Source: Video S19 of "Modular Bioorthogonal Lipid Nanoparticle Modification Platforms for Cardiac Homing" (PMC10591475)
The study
The authors build a two-part protein system for coating lipid nanoparticles. One part is a membrane anchor (supercharged GFP with SpyCatcher); the other carries mCherry and SpyTag, with or without CshA, a bacterial fibronectin-binding protein. They test coated particles and free proteins on C2C12 myoblasts and in living zebrafish larvae.

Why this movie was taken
It is one of the free-protein controls. A larva 2 days after fertilization received 2 nL of 30 µM protein fusion 3 (mCherry-SpyTag, without CshA, GFP anchor or nanoparticles) in the duct of Cuvier. The heart, dorsal aorta and caudal vein plexus were filmed in separate movies; this one is the caudal vein plexus, a venous region. Red is mCherry, marking the injected protein. Single-panel live confocal view; printed clock from 0.00 to 30.30 s; scale bar 10 µm.

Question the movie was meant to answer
Where is the injected control protein found in the venous vessels, and does its signal stay diffuse or collect at particular places during filming?

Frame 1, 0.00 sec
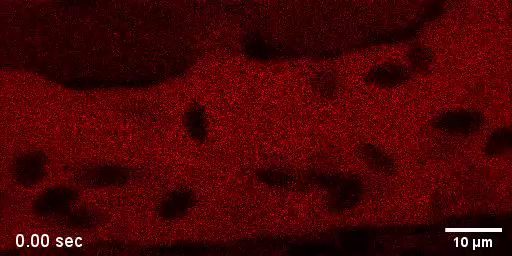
The caudal vein plexus is a network of venous channels in the larval tail that carries blood back toward the heart. Thin endothelial cells line it and wrap the tissue islands between channels. In zebrafish larvae, part of this venous endothelium is known to act as a scavenger, using receptors such as the stabilins to clear certain proteins and nanoparticles from blood, and macrophages also reside here. This control asks whether mCherry-SpyTag, lacking both CshA and the supercharged GFP anchor, simply travels in plasma or is captured by the wall or by phagocytes.

At the start, the protein is dissolved in plasma: mCherry fills a channel roughly 30 µm wide with nearly even, grainy signal, the grain probably being detector noise. Blood cells appear as dark silhouettes about 6–9 µm long, probably mostly nucleated, flattened red cells seen at different angles, because they exclude the protein. The boundary between lumen and tissue islands is a dark rim, probably endothelium, with no bright lining or puncta, so no wall capture is evident yet. The islands beyond hold a weak signal, which could be leaked protein, autofluorescence or out-of-focus plasma. A single frame cannot show which blood cells are flowing and which are stationary.

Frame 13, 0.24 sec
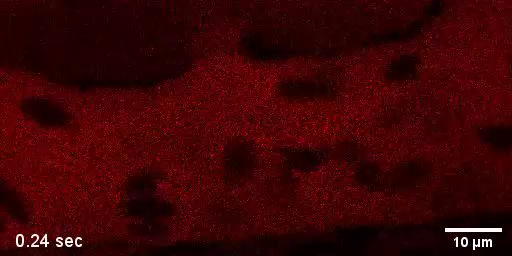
The caudal vein plexus is actively perfused. Most blood cells are carried through the channel so quickly that their arrangement is replaced within about 0.06 s. Shifting by at least a body length in that time implies speeds probably above 100 µm/s, but individual cells cannot be matched well enough to give a direction or show a heartbeat-linked pulse. One silhouette, about 6 by 7 µm, behaves differently: it sits just below the right-hand tissue island at 0.00 s and stays there at every sample, so it is not a freely travelling cell. The other faint silhouettes are probably cells partly outside the focal plane.

mCherry-SpyTag stays dissolved in the plasma between these cells and also enters the gap between the two tissue islands, probably a connecting channel. The endothelial rim holds its position and remains dark, without puncta. The signal dims in both lumen and islands, too quickly and broadly for clearance, so an imaging or bleaching effect is more likely.

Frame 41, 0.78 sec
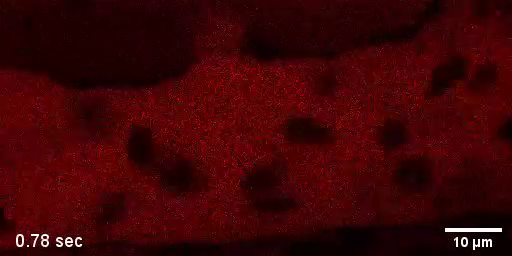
Venous flow continues without pause, and the plasma still carries mCherry-SpyTag as a dissolved protein. The silhouettes of most blood cells are rearranged at each sampled time. The left half of the channel is nearly empty of cells at 0.36 s and well populated by 0.42 s, so red cells are unevenly spaced in the stream; whether this follows the heartbeat cannot be told.

Two faint silhouettes stay behind while other cells pass. The one centred about 4 µm below the edge of the right-hand tissue island keeps its position. A second, larger one, roughly 10 µm long, hugs the opposite wall near the right-hand end of the vein. Either may be a cell resting on the endothelium, such as a macrophage or an arrested blood cell, or a fold of the wall just outside the focal plane. Both exclude mCherry rather than gathering it, so they give no sign of uptake.

The rim stays dark and free of puncta. Plasma signal varies only slightly, which argues against rapid clearance, though half a second is too short to exclude slow scavenging.

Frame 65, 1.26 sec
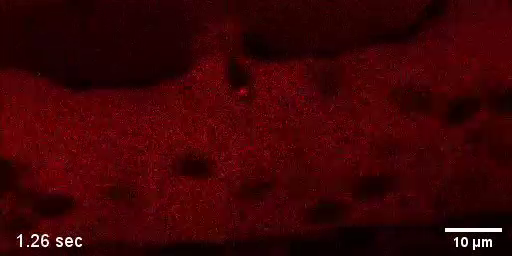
The connecting channel between the two tissue islands now proves to be a passage for blood cells, as the earlier note suspected. At 1.26 s an elongated cell lies in its mouth, its long axis along the opening, so this channel probably joins or drains the main vein; one position cannot show which way the cell is travelling.

Flow stays fast, with blood cells rearranged at every sampled time and their number rising and falling, still without a clear heartbeat rhythm. The faint silhouette below the right-hand island persists, strengthening the case for a resting cell or wall fold.

A bright spot of about 2 µm touches the cell at the channel mouth, and similar specks appear near other blood cells at 0.96 and 1.14 s. None stays in place, so they may be drifting protein aggregates, cell-associated protein or noise, but not wall capture. Most mCherry-SpyTag remains diffuse in plasma, and the endothelial rim remains dark.

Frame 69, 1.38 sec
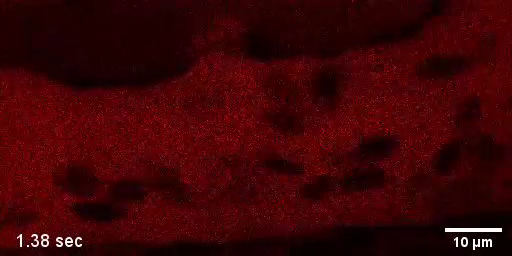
The connecting channel is probably feeding blood into the main vein, which would be the first hint of flow direction here. At 1.26 s a blood cell sat in its mouth with a bright mCherry speck at its tip. At 1.32 s a similar speck touches a cell in the main vein, under the right-hand island. If this is the same pair, the speck moved about 9 µm, or roughly 150 µm/s, consistent with the earlier speed estimate, and its changed position on the cell would mean the cell tumbled as it entered the vein. The match is tentative, because the 1.32 s cell overlaps the site of the persistent silhouette.

By 1.38 s the speck is gone, so it was a moving object, perhaps an aggregate or protein stuck to a blood cell, rather than retained uptake. A darker, upright silhouette remains near the suspected resting cell, which could be that cell or a passing one. The remaining mCherry-SpyTag is still diffuse in plasma, and the endothelial rim stays dark.

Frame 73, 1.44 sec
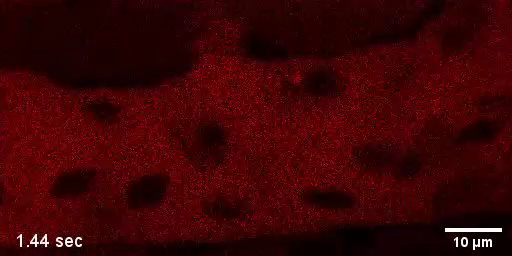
The vein keeps flowing fast, replacing its red cells within 0.06 s, including in the plasma below the left-hand island that was nearly cell-free at 1.38 s. A dark silhouette lies just below the right-hand island at both times, now broader along the vessel. The faint feature at this site has held its place since the start, so the darker, changing shape is better explained by successive red cells passing over it than by one tethered cell rocking in the flow.

A small bright mCherry speck is again visible, on the side of this silhouette nearer the connecting channel and about 1 µm from the 1.32 s site, after being absent at 1.38 s. It could be a second speck carried along the same path from the channel, or protein on something that moves in and out of focus. The direction suggested between 1.26 and 1.32 s therefore stays tentative, and one brief reappearance does not establish uptake.

Elsewhere mCherry-SpyTag remains diffuse in plasma, and the endothelial rim stays dark.

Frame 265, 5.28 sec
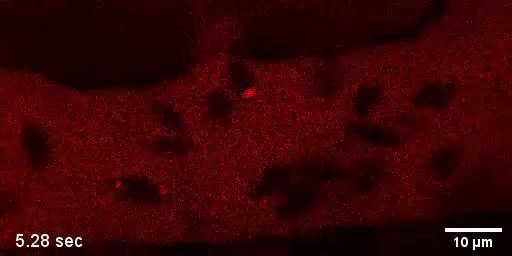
The vein stays perfused, and its flow direction can now be read. Between successive 0.06 s samples in this interval, the pattern of blood cells shifts from the left-hand island toward the right-hand one, most consistently by about 39 µm, or 650 µm/s; faster steps would carry many cells out of view. Because caudal veins drain toward the heart, the right-hand end is probably the headward, downstream side.

mCherry-SpyTag is still mainly a plasma solute, but small bright deposits keep turning up against blood cells and in the stream. A speck about 2 µm from the opposite wall at 4.32 s is followed at 4.38 s by one 24 µm downstream at the same distance from the wall, which fits a drifting aggregate. At 5.28 s the brightest, about 2 µm across, touches a cell just below the mouth of the connecting channel, and fainter specks cap both ends of an elongated cell in the lower half of the vein. Such brief associations fit protein or small aggregates carried on or beside circulating cells, though light refracted by these cells could also brighten their edges.

The faint silhouette below the right-hand island stays in place without a lasting speck, and remains either a resting cell or a wall fold. The endothelial rim gains no lasting signal, so venous scavenging is not detectable yet.

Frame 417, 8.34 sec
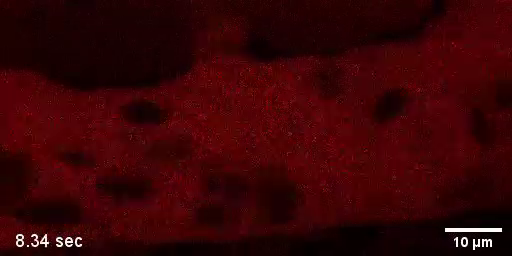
The vein keeps carrying blood and mCherry-SpyTag with no sign of retention, and the connecting channel now proves to feed it. When a cell occupies the channel, the next sample tends to show one in the main vein below the right-hand island, about 20 to 25 µm on, whereas the previous sample does not. Blood therefore leaves the channel and joins the downstream flow, at roughly 350–400 µm/s. The bright speck at its mouth at 5.28 s is probably the one seen beside a cell 24 µm farther along at 5.34 s. Cells appear on the right-hand side of the mouth only at intervals, as at 5.28, 5.76 and 7.32 s, so this tributary delivers red cells intermittently.

Other specks touch one cell in mid-channel at 6.78 s and another below the right-hand island at 7.80 s. None remains at those sites by 8.34 s, although smoothing of the image could hide the faintest ones. This supports protein or aggregates travelling with blood over capture by endothelium or a resident phagocyte.

The faint silhouette below the right-hand island holds its position, looking darker at 7.80 s, probably because a red cell passes over it. Its fixed position favours a wall fold or firmly resting cell, and it gathers no mCherry. The endothelial rim stays dark.

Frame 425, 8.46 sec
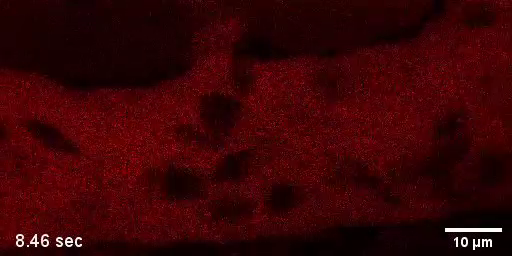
The vein keeps replacing its blood cells within each 0.06 s, while mCherry-SpyTag stays dissolved in the plasma around them. By 8.46 s a loose group of cells lies below the connecting channel, with a faint elongated silhouette again along the right-hand side of its mouth. No lasting feature occupies that site, so the silhouette is probably another cell leaving the channel for the vein. A slanted cell at 8.40 s resembles one nearer the left-hand end at 8.46 s, but that position lies upstream, so the second is a new arrival rather than the same cell. Single cells are hard to follow because a typical step is several body lengths.

The persistent silhouette below the right-hand island darkens at 8.40 s and is faint again at 8.46 s, as expected if a red cell briefly crosses a fixed feature. It still gathers no mCherry. No distinct speck stands out from the grain, and the endothelial rim remains dark, so capture is still not detectable.

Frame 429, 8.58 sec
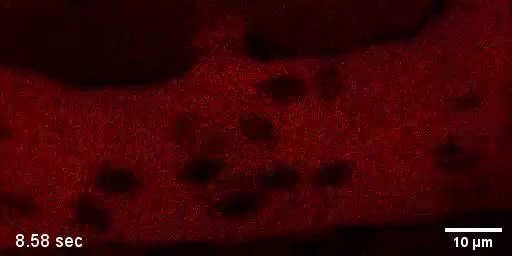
The vein continues to carry red cells in uneven clusters through plasma in which mCherry-SpyTag stays dissolved. The group below the connecting channel at 8.46 s is gone by 8.52 s, leaving the plasma there almost cell-free, and by 8.58 s about ten cells have spread through the stream. At steps of roughly 40 µm or more per 0.06 s, any local group is swept downstream between samples, so each image shows a fresh stretch of blood. The change in number reflects how unevenly red cells are packed along the stream; a heartbeat could alter how fast they pass, but cannot be judged from three samples.

The elongated silhouette at the right side of the connecting channel's mouth is absent at 8.52 and 8.58 s, as expected for a passing cell. The faint silhouette below the right-hand island, by contrast, holds its place throughout, with another cell beside it at 8.58 s. Neither it nor the dark endothelial rim gathers mCherry, so capture remains undetectable.

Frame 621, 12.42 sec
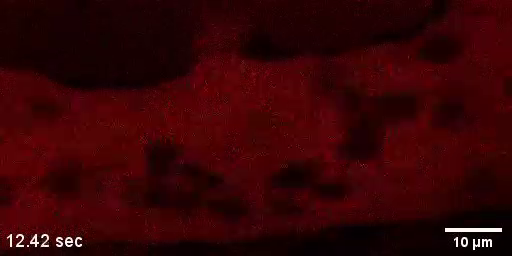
The vein remains perfused, and mCherry-SpyTag still behaves as a plasma solute nearly four seconds later. Flow in this stretch pulses: the step between samples changes about 3.2 times per second, a rate expected for heartbeats (up to 173 per minute, or 2.9 per second, reported near 50 hours of age; PMC8589177). The heart's rhythm therefore still reaches this vein.

A compact mCherry speck, about 1–2 µm across, skims the wall opposite the tissue islands, the closest yet to possible endothelial capture. It lies at 10.26 s near the left end and at 10.32 s 14 µm downstream, and a similar speck touches the wall 42 µm farther on at 10.50 s. If these are one object, it moves at a steady 235 µm/s on average, slower than mid-stream cells as expected beside a wall. It is not visible at 10.38 and 10.44 s, so the last link is tentative, but no site keeps the signal. This fits an aggregate drifting along the endothelium rather than internalized protein. A weaker speck caps the tip of a tilted blood cell at 10.50 s.

The silhouette below the right-hand island stays without gathering mCherry. The larger one at the downstream end has drawn its upstream edge back by about 3 µm since the start, which suggests a cell slowly moving along the wall rather than a rigid fold. The endothelial rim remains dark, although image smoothing at 12.42 s could hide faint puncta.

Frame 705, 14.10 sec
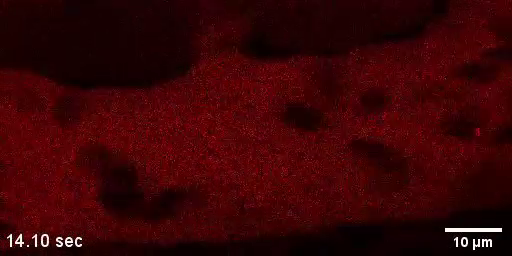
The vein keeps moving red cells through protein-filled plasma, and mCherry-SpyTag still shows no lasting capture. Cell density stays uneven: the stream below the left-hand island is almost cell-free at 13.80 s, yet at 14.10 s two or three cells form a curved chain there. They may be touching as they tumble or simply overlapping in depth, since one view cannot show adhesion.

Specks of about 1 µm touch a blood cell below the left-hand island at 13.26 s and another at the far right of the vein at 14.10 s. Neither site is bright at the other time, again favouring small aggregates or protein carried with cells, or noise, over uptake by a fixed cell.

No cell clearly occupies the connecting channel's mouth at these sampled times, consistent with its intermittent delivery of red cells. The silhouette below the right-hand island persists without gathering mCherry, and the endothelial rim stays dark.

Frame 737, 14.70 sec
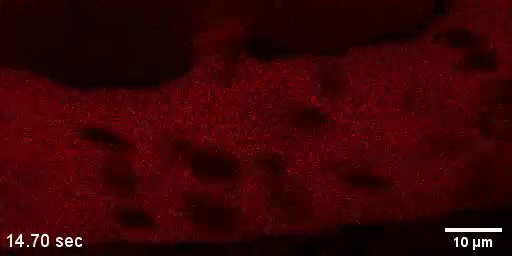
The vein keeps sweeping red cells along in plasma that still holds dissolved mCherry-SpyTag. The curved chain below the left-hand island is gone by 14.16 s, replaced by separate cells, so it was a passing group or an overlap in depth, not cells held on the wall. Faint silhouettes reappear at or just below the connecting channel's mouth at 14.16, 14.52 and 14.70 s, fitting intermittent delivery of red cells from this tributary into the vein.

A compact speck of about 1–2 µm lies in open plasma at 14.64 s, clear of any visible cell, and is gone by 14.70 s. Light bending at a cell's edge explains this one poorly, unless the cell is out of focus, so a small drifting protein aggregate is more likely. Other specks touch blood cells at 14.16 and 14.28 s without persisting.

The fixed silhouette below the right-hand island remains, with a darker cell beside it at 14.40 s, and gathers no mCherry. The endothelial rim also stays dark, so there is still no sign of capture.

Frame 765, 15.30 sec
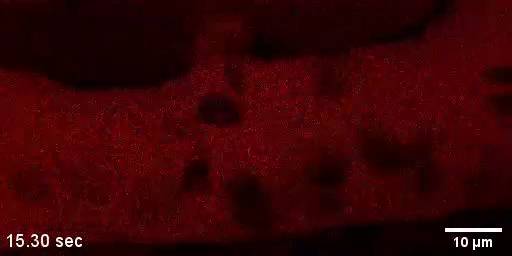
The vein stays briskly perfused, and some mCherry specks now lie within the outlines of blood cells, not just at their edges. At 15.00 s specks sit on two neighbouring cells near the right end of the vein, and at 15.12 s a brighter one, about 1–2 µm across, lies inside an elongated silhouette in the same region. With flow this fast, it is probably a different cell. Edge refraction explains that position less well than protein stuck to a cell, an aggregate overlying it in depth, or material inside a circulating phagocyte. Cell type and internalization cannot be judged here. By 15.18 s the site has no speck, so the signal is not fixed to the wall.

A well-focused cell lies just below the connecting channel at 15.30 s, with a fainter one in its mouth, consistent with intermittent delivery from this tributary. The persistent silhouette below the right-hand island is repeatedly obscured by passing cells but reappears without gathering protein. Most mCherry-SpyTag remains dissolved in plasma, and the endothelial rim stays dark.

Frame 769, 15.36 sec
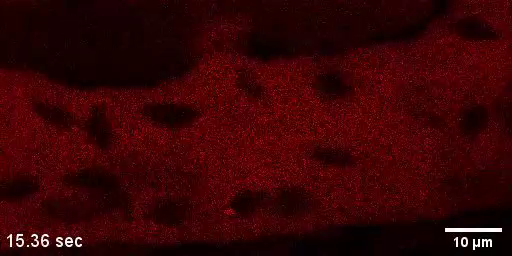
The vein delivers another cluster of red cells into plasma that, around and below the left-hand island, held almost none 0.06 s earlier. At least half a dozen cells now occupy that stretch, tilted in different directions, which fits tumbling cells in an unevenly packed stream. Flow runs from the left-hand island toward the right-hand one, so these are new arrivals from upstream. At a typical step of 40 µm or more per sample, the stretch of about 30 µm is refilled completely between images. The cell that lay below the connecting channel at 15.30 s has been carried downstream and cannot be the one now nearer the left-hand island.

An mCherry speck of about 1–2 µm caps the tip of a cell near the wall opposite the islands, but it sits several micrometres inside the lumen. It could be cell-associated protein, an aggregate or an edge effect, not demonstrated wall capture. The persistent site below the right-hand island looks darker, probably from an overlapping passing cell, and gathers no mCherry. The rest of the protein remains diffuse in plasma, and the endothelial rim stays dark.

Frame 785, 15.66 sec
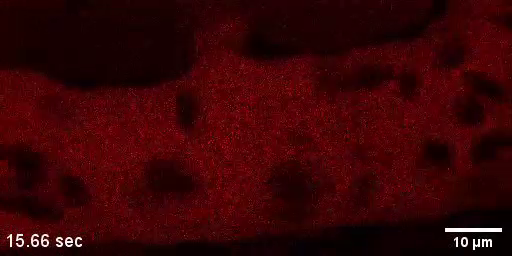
The vein keeps passing red cells in irregular bursts while mCherry-SpyTag stays dissolved around them. The cluster below the left-hand island thins to one well-focused cell and a few faint ones by 15.42 s. The stretch is almost empty at 15.48 s, then holds about six cells again at 15.54 s. Cells cross this stretch within one sample, and their number there shows no heartbeat rhythm, so the swings record clusters and gaps arriving from upstream. The connecting channel joins farther downstream and cannot supply them. Elongated profiles mingle with broader, rounder ones at 15.66 s, probably flattened cells turned more face-on or lying outside the focal plane.

The speck near the opposite wall is gone by 15.42 s, which supports moving material or an edge effect over capture. Below the right-hand island, the fixed silhouette fades at 15.42 and 15.48 s, confirming that a passing cell had darkened it at 15.36 s. It gathers no mCherry, and the endothelial rim remains dark.

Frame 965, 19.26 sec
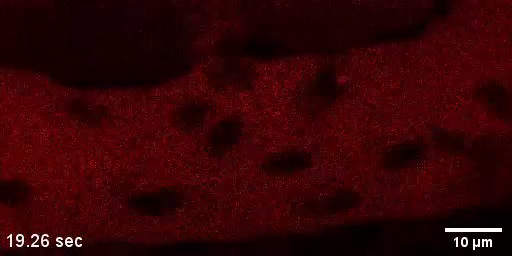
The vein keeps moving red cells through plasma in which mCherry-SpyTag remains dissolved. An elongated cell stands upright along the connecting channel's mouth at 16.26 s and a slanted one lies just below it at 17.46 s, fitting red cells that leave the channel and turn into the main stream, while many mid-vein cells lie roughly along the vessel. Shear can align flattened cells, but cells moving this fast are also slanted slightly by the scan, so tilt alone is a weak guide to flow paths. The vein is most crowded at 18.66 s, in keeping with uneven packing.

A compact mCherry speck of about 1 µm, brighter than most, touches a cell at the right end at 18.06 s and is gone by 18.66 s, again favouring mobile material over capture. The silhouette below the right-hand island persists and darkens at 19.26 s, probably from a passing cell. A weak speck at its edge then is too brief to show uptake. The larger silhouette by the opposite wall has now withdrawn its upstream edge by about 5 µm since the start, most simply a leukocyte creeping downstream, and it too excludes mCherry. The endothelial rim stays dark.

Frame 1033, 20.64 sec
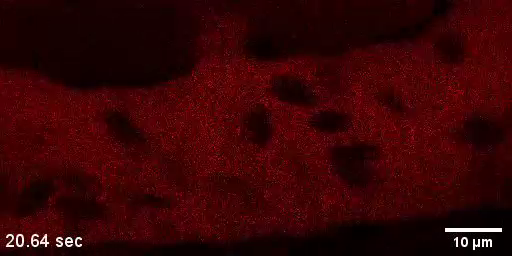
The vein keeps red cells moving through plasma that still holds dissolved mCherry-SpyTag, and several compact specks again travel with or beside those cells. At 20.16 s one touches a cell near the left end. At 20.40 s two more appear near the wall opposite the islands, one at the tip of an elongated cell and one beside a cell group. All three sites are clear by 20.64 s, so mobile aggregates or cell-associated protein remain more likely than wall uptake. Their compactness makes edge refraction alone less convincing, but internalization cannot be judged.

The blunt silhouette about 8 µm wide in mid-vein at 20.64 s is probably a red cell turned face-on, or two overlapping. The fixed feature below the right-hand island is now barely visible and gathers no lasting mCherry. The dark rim stays thickest at that island's corner beside the connecting channel, possibly an endothelial cell body bulging around its nucleus, and it too excludes the protein.

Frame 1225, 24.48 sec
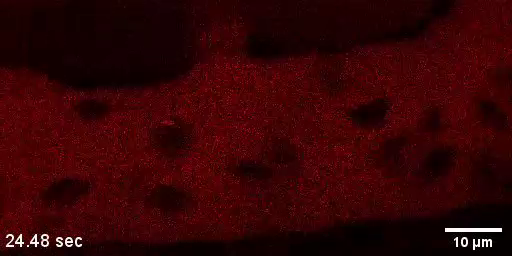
The vein remains briskly perfused, and mCherry-SpyTag is still mainly a plasma solute after more than 24 s. Cell traffic swings from sparse in mid-vein at 21.30 s to crowded at 21.90 and 22.56 s. Two slanted cells lie at and just below the connecting channel's mouth at 21.90 s, again fitting red cells delivered from this tributary into the vein.

Compact mCherry specks recur on or beside different cells: below the left-hand island at 21.90 s, near the right end at 22.56 s, and at several scattered cells at 23.82 s. At 24.48 s one lies on the edge of a rounded cell below the left-hand island. None stays at its site in the next sample, so carried protein or aggregates remain likelier than wall capture, though binding and uptake by circulating cells cannot be separated.

The faint feature below the right-hand island is visible again, so its near-disappearance at 20.64 s was not departure. It gathers no lasting mCherry, and the dark rim, including the thick corner, stays in place.

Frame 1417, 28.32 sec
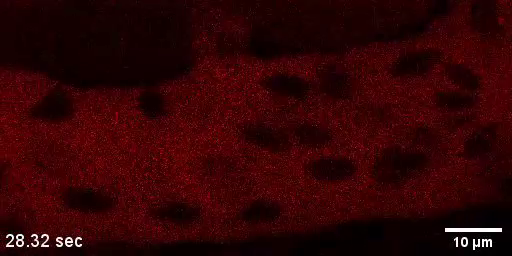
The vein still carries red cells in uneven numbers, and mCherry-SpyTag remains mostly dissolved in plasma after 28 s. Raw plasma brightness has slipped by roughly 15% since the first seconds, but the tissue islands lose a similar absolute amount, about a third of their signal. Plasma brightness above the islands is therefore nearly unchanged, which suggests bleaching of immobile background rather than clearance. About fifteen cells are in view at 28.32 s, many lying roughly along the vessel. One below the left-hand island tapers to a point at the dark rim and another touches the rim nearby. Neither site was occupied in this way at 27.66 s, so brief contact or overlap is as likely as adhesion.

At 26.40 s a compact mCherry speck lies within the outline of a broad, rounded cell in mid-vein. A circulating phagocyte is possible, but so is a red cell seen face-on with protein on its surface or an aggregate above it. Specks on other cells at 25.14 and 27.06 s are also transient, again arguing against fixed wall capture.

The silhouette below the right-hand island persists without gathering protein, and the endothelial rim stays dark.

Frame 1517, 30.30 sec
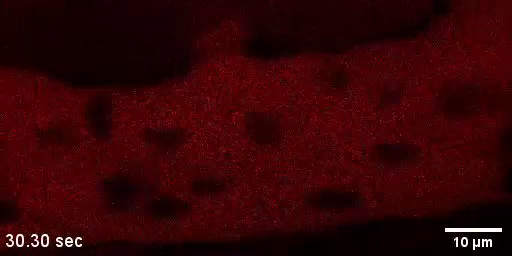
The vein ends the recording still perfused, with mCherry-SpyTag dissolved in the plasma and no lasting deposit on the wall. The two cells at or near the rim below the left-hand island at 28.32 s are gone by 28.68 s, so they were passing or touching briefly rather than adhering. An upright cell near that rim at 30.30 s is another recent arrival.

Specks lie on cells near the left end and in the right half of the vein at 28.68 s, and a brighter one sits between two left-end cells at 28.98 s. Those sites are clear by 29.34 s, again fitting mobile aggregates or cell-associated protein. The silhouette below the right-hand island lasts to the end without gathering mCherry, having shifted only about 1.5 µm since the start. The larger one by the opposite wall has moved about 8 µm downstream and away from its first position, near 0.3 µm/s, while the left-hand rim stayed still. It is probably a leukocyte crawling or being slowly pushed along the endothelium, although a change of focus could contribute, and it takes up no visible mCherry.

Over 30 s, this control therefore behaves mainly as a plasma solute. That probably reflects weak binding to endothelium, but slower scavenging, or uptake too faint to detect, cannot be excluded.

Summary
The caudal vein plexus is a network of endothelium-lined channels returning tail blood to the heart. Here it stayed perfused throughout, while injected mCherry-SpyTag behaved mainly as a plasma solute. From 0.00 s the protein filled the main vein and a side channel between two tissue islands, and blood cells, probably mostly red cells, excluded it. Blood ran from the left-hand island toward the right-hand one, probably headward, at about 600 µm/s in the slow phase and at least about 1,100 µm/s in the fast phase. The speed pulsed about 3.2 times per second, probably with the heartbeat. The side channel fed red cells into the vein intermittently (1.26, 16.26, 21.90 s). Compact specks, often beside cells, appeared and vanished or drifted downstream. Two silhouettes stayed by the walls without collecting protein: one below the right-hand island kept nearly the same position, and a larger one by the opposite wall crept about 8 µm downstream. At 30.30 s plasma was still labelled and the endothelial rim dark.

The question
The movie partly answers it. The control protein is in the plasma of the main vein and side channel, and it stays mostly diffuse; compare 0.00, 1.44, 15.66 and 30.30 s. The rim remains dark, with no growing lining or lasting puncta. A speck skimming the opposite wall lay at 10.26 s, was 14 µm downstream at 10.32 s and was probably the one at the wall at 10.50 s; specks on or beside cells, such as at 15.12 and 28.98 s, also disappear. Tissue islands lost about half their brightness and plasma about a sixth, but plasma brightness above the island background changed little, so the dimming looks like bleaching of immobile background rather than clearance. Sustained wall capture is therefore not detected, consistent with weak endothelial binding. Thirty seconds in one plane cannot exclude slower scavenging or faint uptake, and image smoothing, as at 12.42 s, could hide small puncta. The effect of CshA needs its matching movie.

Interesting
First, two protein-free silhouettes linger by the walls. The one below the right-hand island, about 6 by 7 µm, is there from 0.00 to 30.30 s; the larger one opposite moves about 0.3 µm/s downstream while the left-hand rim stays still. The second is probably a crawling leukocyte, and the first a resting cell or wall fold. I am confident of their persistence and of the movement, less so of their identity, because a slow focus change could contribute. Macrophage and endothelial reporter lines with z-stacks would test this.

Second, mCherry specks of about 1–2 µm lie near blood cells about twice as often as chance predicts, sometimes within their outlines (15.12, 26.40 s), and one lies in open plasma (14.64 s). Some seem to travel, such as the speck that moved 24 µm with a cell between 5.28 and 5.34 s. They could be aggregates, surface-bound protein or cargo in circulating phagocytes. I have moderate confidence that the brighter ones are real; edge refraction remains possible for others. Uninjected larvae, aggregate-free protein and blood-cell reporters would test this.

Third, flow speed pulses at about 3.2 per second, yet cell number below the left-hand island swings without that rhythm (15.36–15.54 s). That stretch lies upstream of the side channel, so the clusters must already be in the blood arriving from the tail. How they form is a guess; faster imaging of labelled red cells farther upstream would test it.

